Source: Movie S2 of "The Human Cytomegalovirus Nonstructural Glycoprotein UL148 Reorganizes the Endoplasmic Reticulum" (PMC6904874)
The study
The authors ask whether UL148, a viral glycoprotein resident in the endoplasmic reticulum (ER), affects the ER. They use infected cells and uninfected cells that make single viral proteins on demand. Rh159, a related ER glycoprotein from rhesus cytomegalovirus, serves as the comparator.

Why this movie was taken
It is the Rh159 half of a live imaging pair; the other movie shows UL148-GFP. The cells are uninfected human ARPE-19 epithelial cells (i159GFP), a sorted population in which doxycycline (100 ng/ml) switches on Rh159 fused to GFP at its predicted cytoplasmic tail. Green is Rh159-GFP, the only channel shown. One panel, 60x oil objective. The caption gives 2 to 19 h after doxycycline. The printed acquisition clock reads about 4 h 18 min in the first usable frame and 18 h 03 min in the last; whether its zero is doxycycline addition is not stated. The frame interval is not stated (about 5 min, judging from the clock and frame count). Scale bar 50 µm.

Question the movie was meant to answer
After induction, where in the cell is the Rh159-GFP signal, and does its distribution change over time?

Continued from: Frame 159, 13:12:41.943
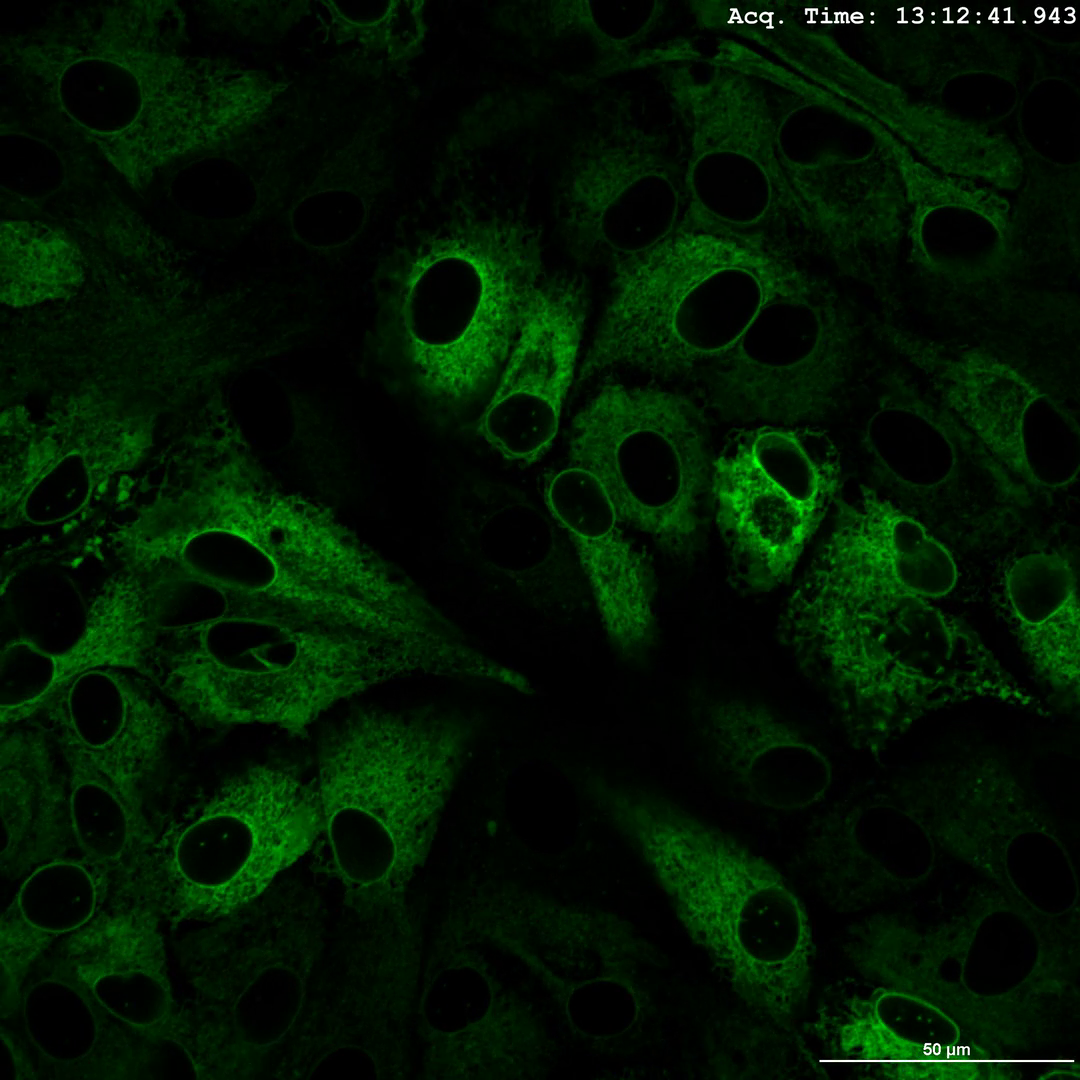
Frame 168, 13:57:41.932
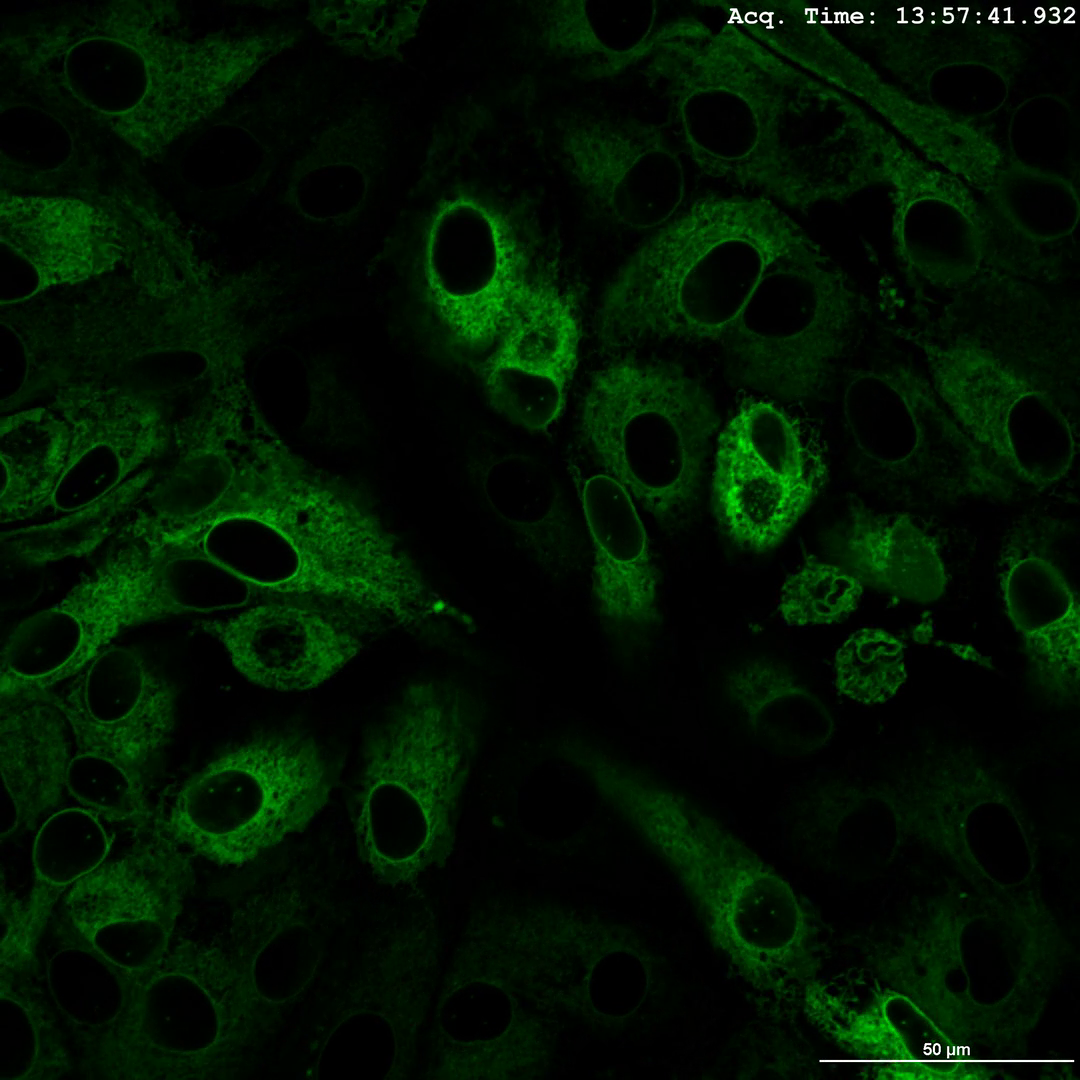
Two more cells take Rh159-GFP through mitosis, both times as part of the ER. In the lower cell of the right-hand pair, the broken outline at 13:12 was envelope breakdown: by 13:22 an irregular dark area, presumably chromosomes and spindle, lies within the meshwork. The cell rounds up, and two daughters are apparent by 13:52. At 13:57 bright, curled outlines in each suggest ER membrane wrapping compact chromosomes, while fragments beyond them probably mark ER left in retraction fibres.

The lined nucleus at the left follows. Its rim is still continuous around blurred folds at 13:27 and gone by 13:32; the cell then contracts around a dark area but has not visibly divided. Its folds may reflect preparation for mitosis, although they appeared over two hours earlier. As it contracts, bright beads form along its retracting margin and along a thin process between it and the large cell above. A dim cell at the upper right also leaves a beaded tip from about 13:47. Both fit ER compressed in thinning processes.

The clumps near the left margin largely disperse, arguing against stable Rh159 deposits. Interphase cells keep rims and fine meshwork, so local coarsening still tracks cell shape and division.

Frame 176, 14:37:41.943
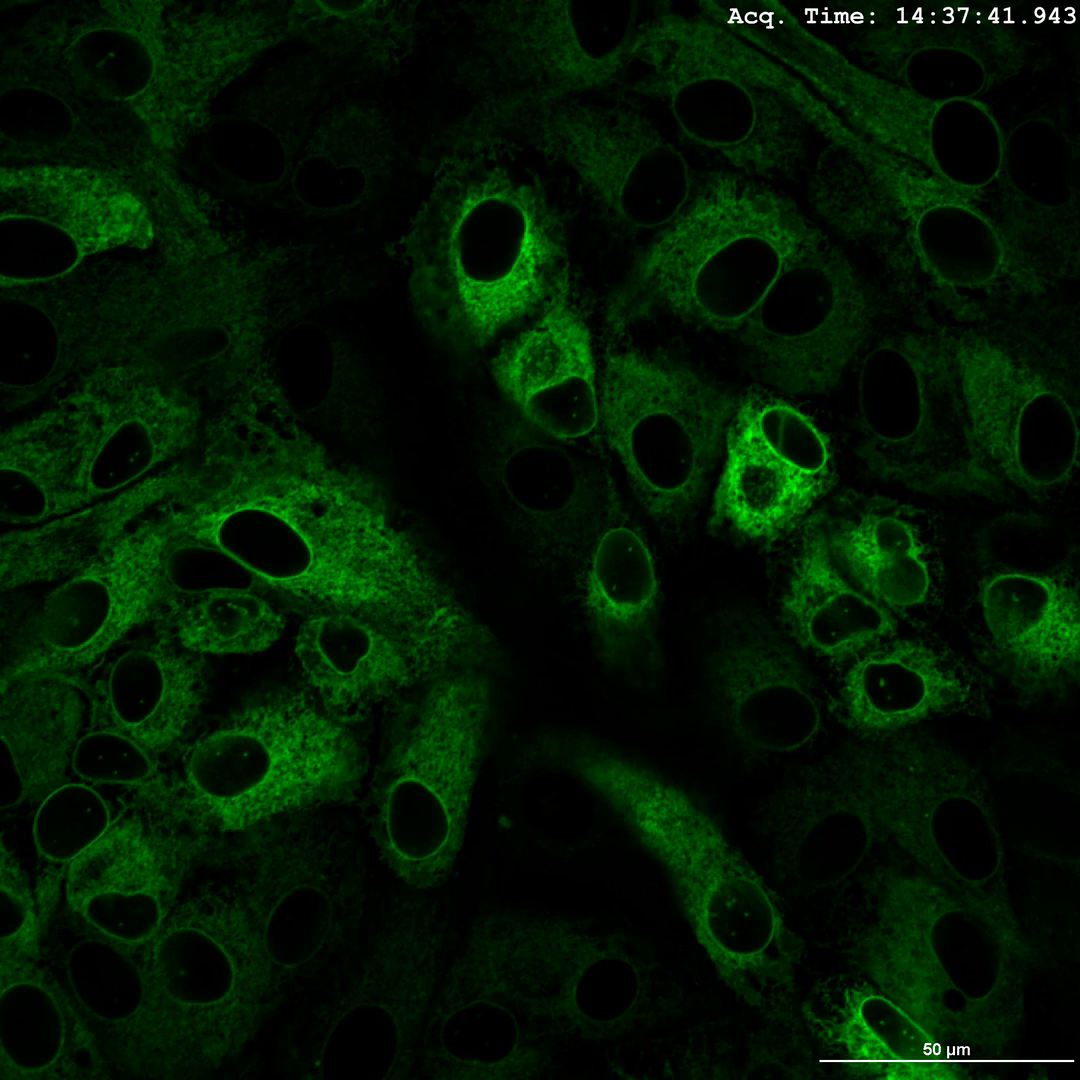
The contracted cell at the left completes mitosis, confirming that its earlier rim loss was envelope breakdown, and its Rh159-GFP returns to new nuclear envelopes. It is elongated and furrowed at 14:02, and two daughters with curled, crumpled outlines are separate by 14:07, about 35 min after breakdown. The earlier right-hand pair took about 40 min, so mitosis proceeds at a similar pace in both; without uninduced cells, whether Rh159 slows it at all cannot be judged.

By 14:37 the right daughter has an open, indented nucleus with a continuous rim; its sister's nucleus is smaller and still contains membrane. In the right-hand pair, the curled outlines of 13:57 have become broader, smoother rims. Chromosomes are probably decondensing while nuclear import and added ER membrane enlarge the nuclei. Points left inside them fit trapped membrane.

Above the left daughters, the clump left in the thin process that beaded as their parent contracted gives way to meshwork at 14:37 as that margin broadens, suggesting compressed ER, although loss from the optical section is possible. Interphase cells keep rims and fine networks.

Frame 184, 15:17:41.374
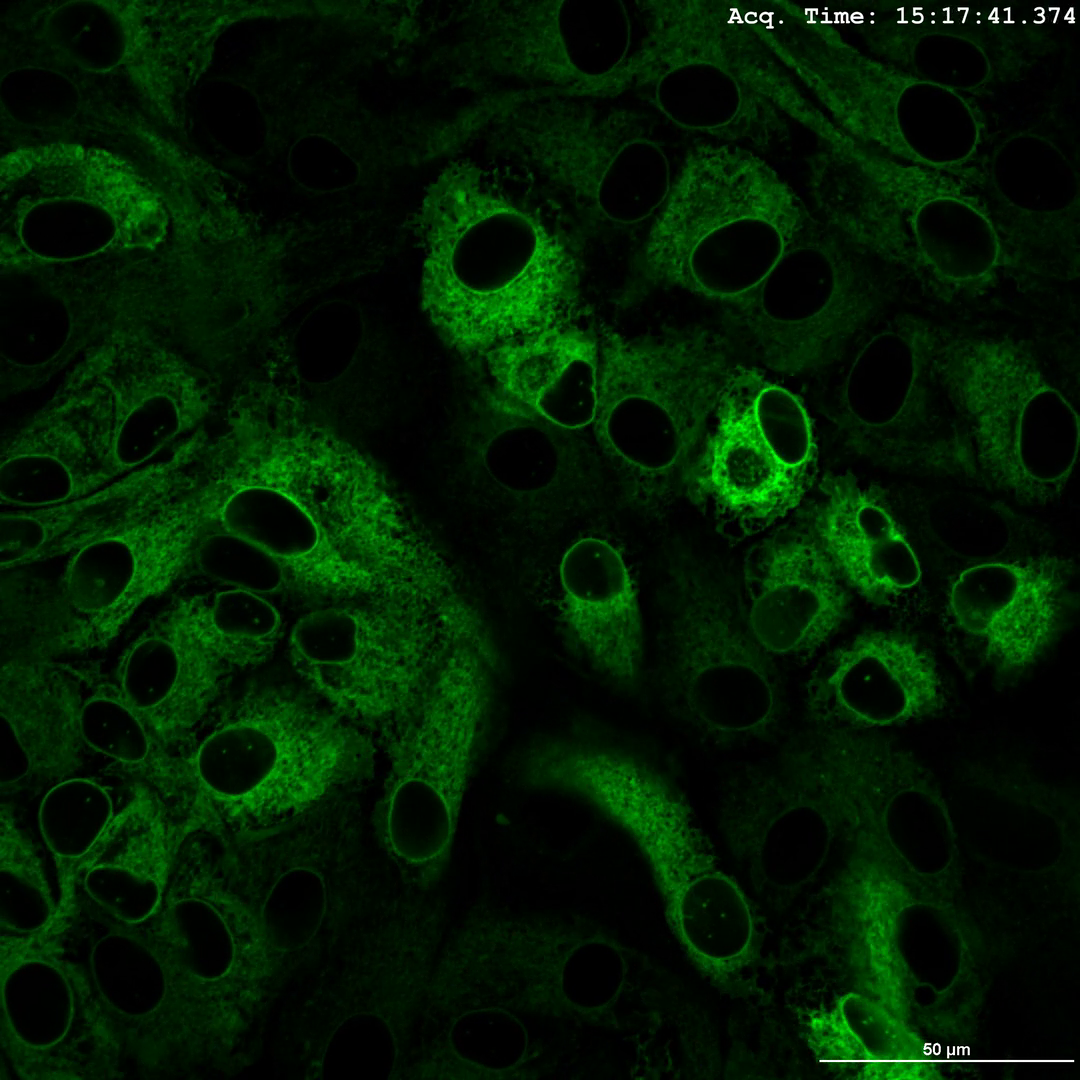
The cells divided earlier are returning to interphase, and Rh159-GFP stays in the nuclear envelope and ER network as their nuclei mature. In the left daughters, the smaller nucleus, which still held membrane at 14:37, becomes a smooth oval with a complete rim, and its sister's indentation eases. Continued import and membrane supply probably drive this.

Among the small cells at the right, the lobed nucleus clears into two dark lobes with sharp rims, while the nucleus beside it fills with haze as it shifts. These opposite changes fit nuclei moving through the optical section better than Rh159 entering nucleoplasm.

The brightest central cell keeps its round dim area beside the nucleus, and fine looping tubules appear at its lower margin. The cell to its left has a similar area, and its nucleus becomes heart-shaped beside it. That arrangement favours a Golgi–centrosome region, though neither is labelled. The upper central cell spreads, opening its dense ER cap into a broader network. No general clustering has developed.

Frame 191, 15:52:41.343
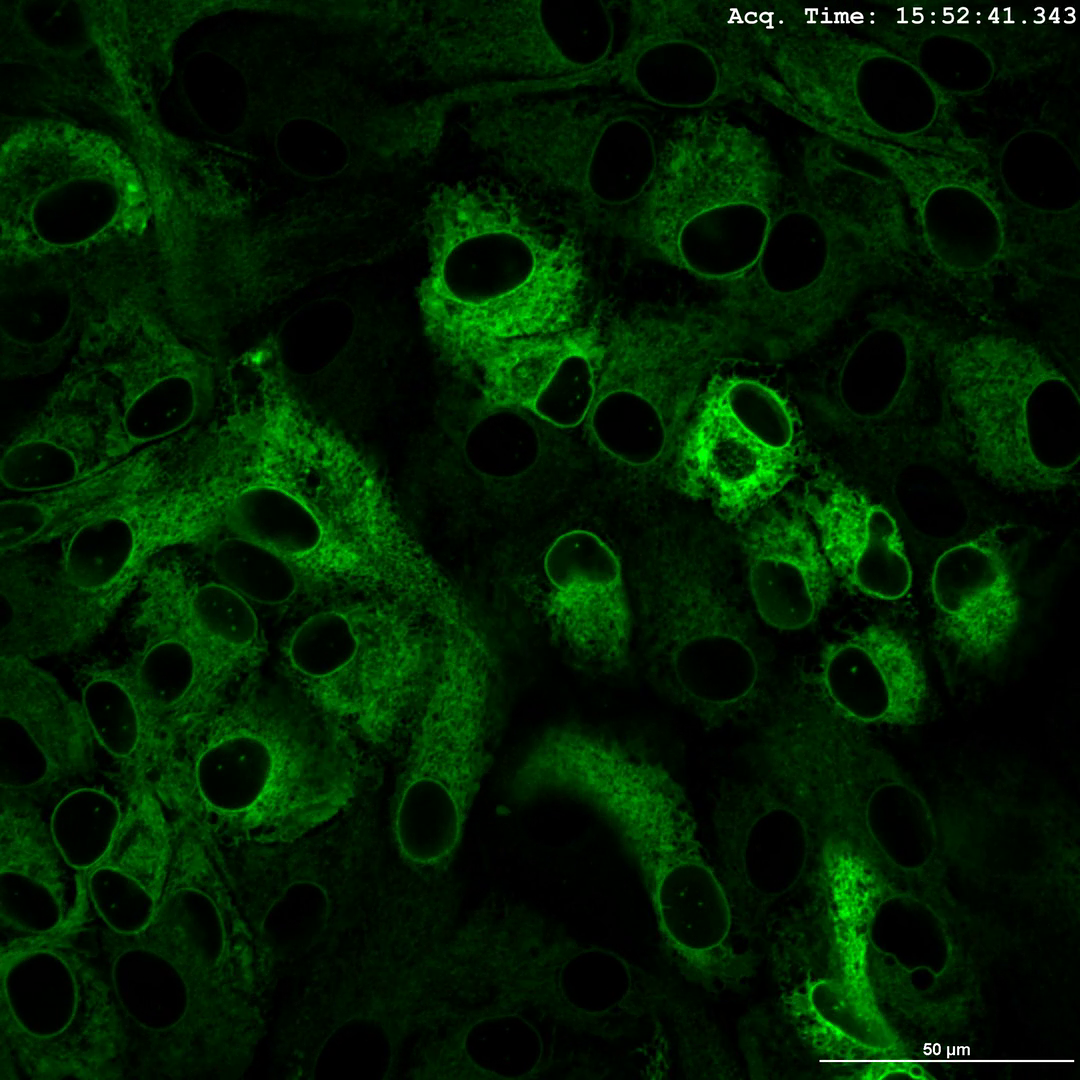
Rh159-GFP still occupies the nuclear envelope and ER network, with local density following cell shape. In the small cells at the right, the lobed nucleus proves to be one nucleus: the waist opens, and a single continuous rim encloses both lobes by 15:52. Its hazy neighbour gradually regains a darker interior and a clearer rim. This reversal supports ER above or below the nucleus entering the optical section, not Rh159 entering the nucleoplasm.

The large bright cell at the left extends a narrowing upper tip, where a compact clump appears from about 15:37. The clump on its opposite side, above the divided pair, dispersed earlier as the margin broadened, so ER compressed into a thin process is the likeliest cause here too, though local Rh159 clustering cannot be excluded. Near the lower edge, a strip of cytoplasm narrows and brightens, consistent with the same crowding. Beside the adjacent dim nucleus, a small dark body has its own rim, as it has since at least 10:22; it may be a nuclear bleb or micronucleus.

No general clustering develops.

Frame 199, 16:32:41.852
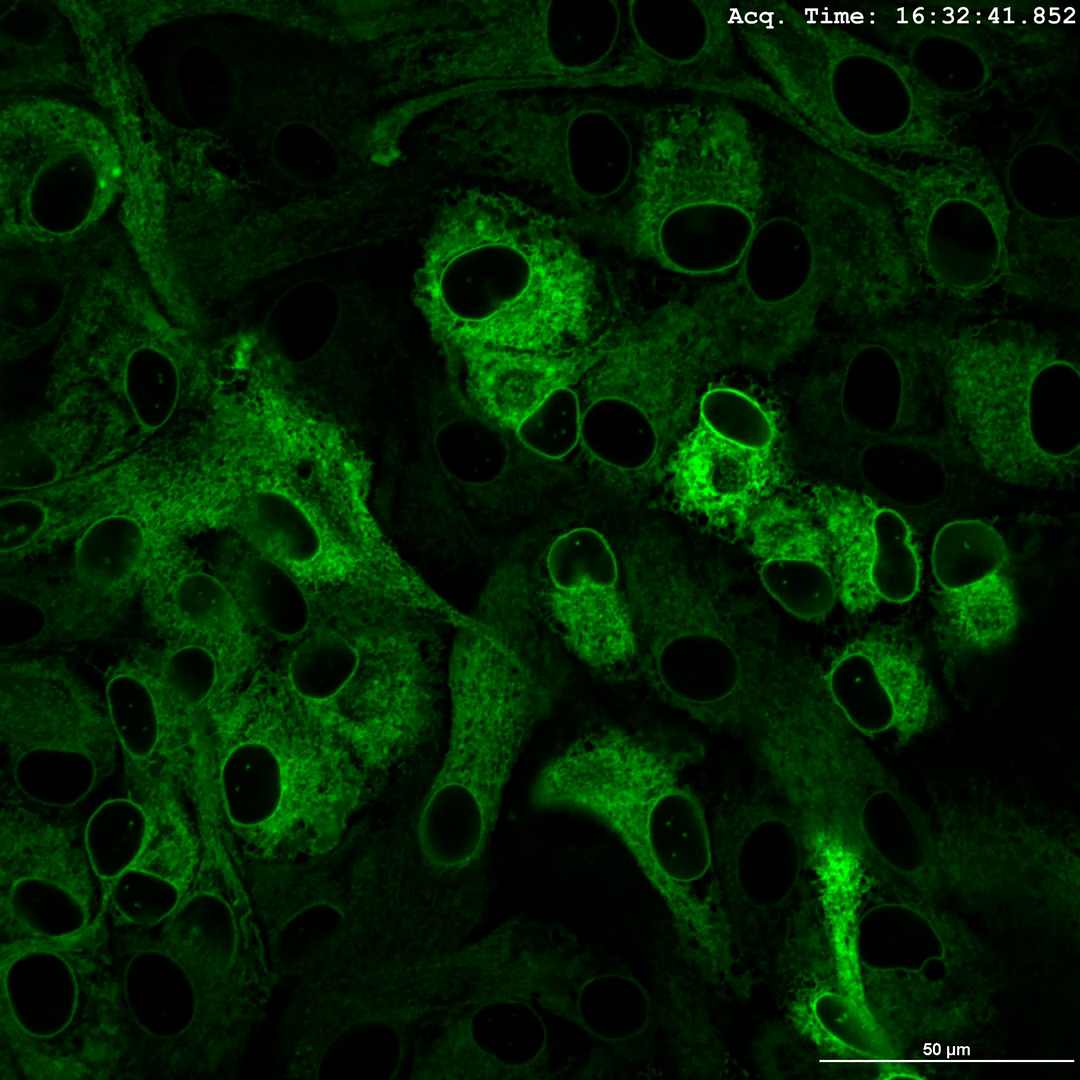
Rh159-GFP moves with the ER as cells change shape and does not gather into deposits. The large bright cell at the left draws its lower side into a thin strand, separating visibly from the elongated cell it had seemed to merge with. The strand carries signal without forming a large clump, and the clump at the cell's upper tip loosens as the margin reshapes, which again favours crowded ER. The curved cell below the centre broadens its blunt end into a fan with fine tubules at the edge, so Rh159 enters the ER of spreading cytoplasm.

In the small central daughter, haze over the nucleus resolves into a sharp notch filled by dense ER, suggesting an indented envelope. The lobed nucleus at the right loses most of its waist. Several cells now show a dim, ringed area beside the nucleus, as in the brightest cell; a recurring feature like this suits a Golgi–centrosome region, still unlabelled. The small rimmed body near the lower edge persists against its nucleus, so bleb and micronucleus both remain possible.

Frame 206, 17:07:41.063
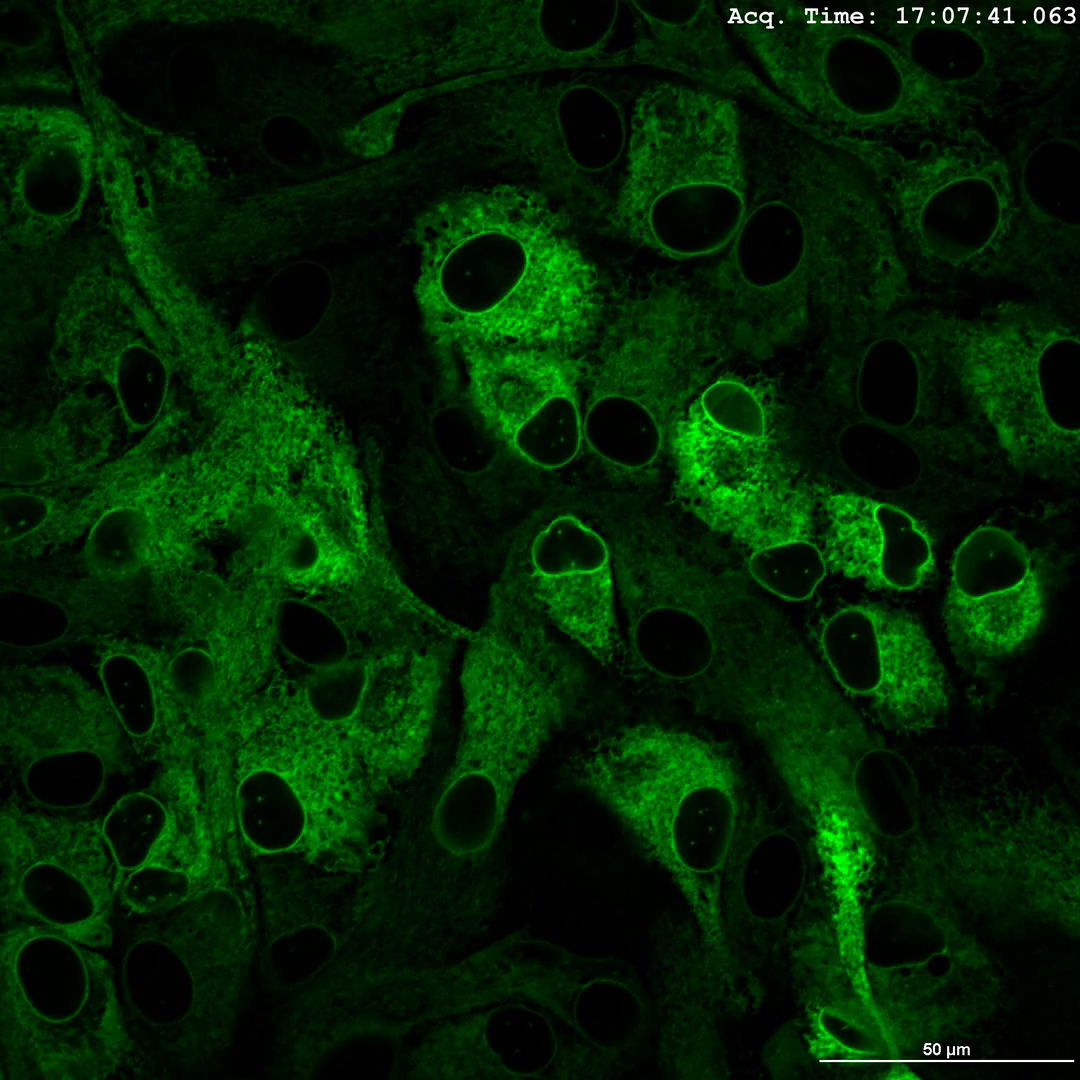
Rh159-GFP remains in the nuclear envelope and ER network while nuclei and cell margins change shape. The lobed nucleus at the right, which had lost most of its waist, becomes crumpled from about 16:57, with several bulges along its outer edge by 17:07. In the small central daughter, the ER-filled notch flattens into a scalloped border with a bright, continuous rim. These nuclei are probably being deformed by the cytoskeleton and crowded cytoplasm. Both rims are intact, so neither shows envelope breakdown.

In the brightest central cell, meshwork partly veils the round dim area, which stays visible with a blurred edge, as the nucleus looks smaller and hazier. Both changes fit a shift in the optical section rather than loss of the structure. The same explanation fits the large left cell, whose nucleus becomes mostly covered by ER. Its tip clump gives way to fine meshwork, again arguing against a stable Rh159 deposit.

The curved cell below the centre draws in its pointed side, yet its ER stays finely reticular.

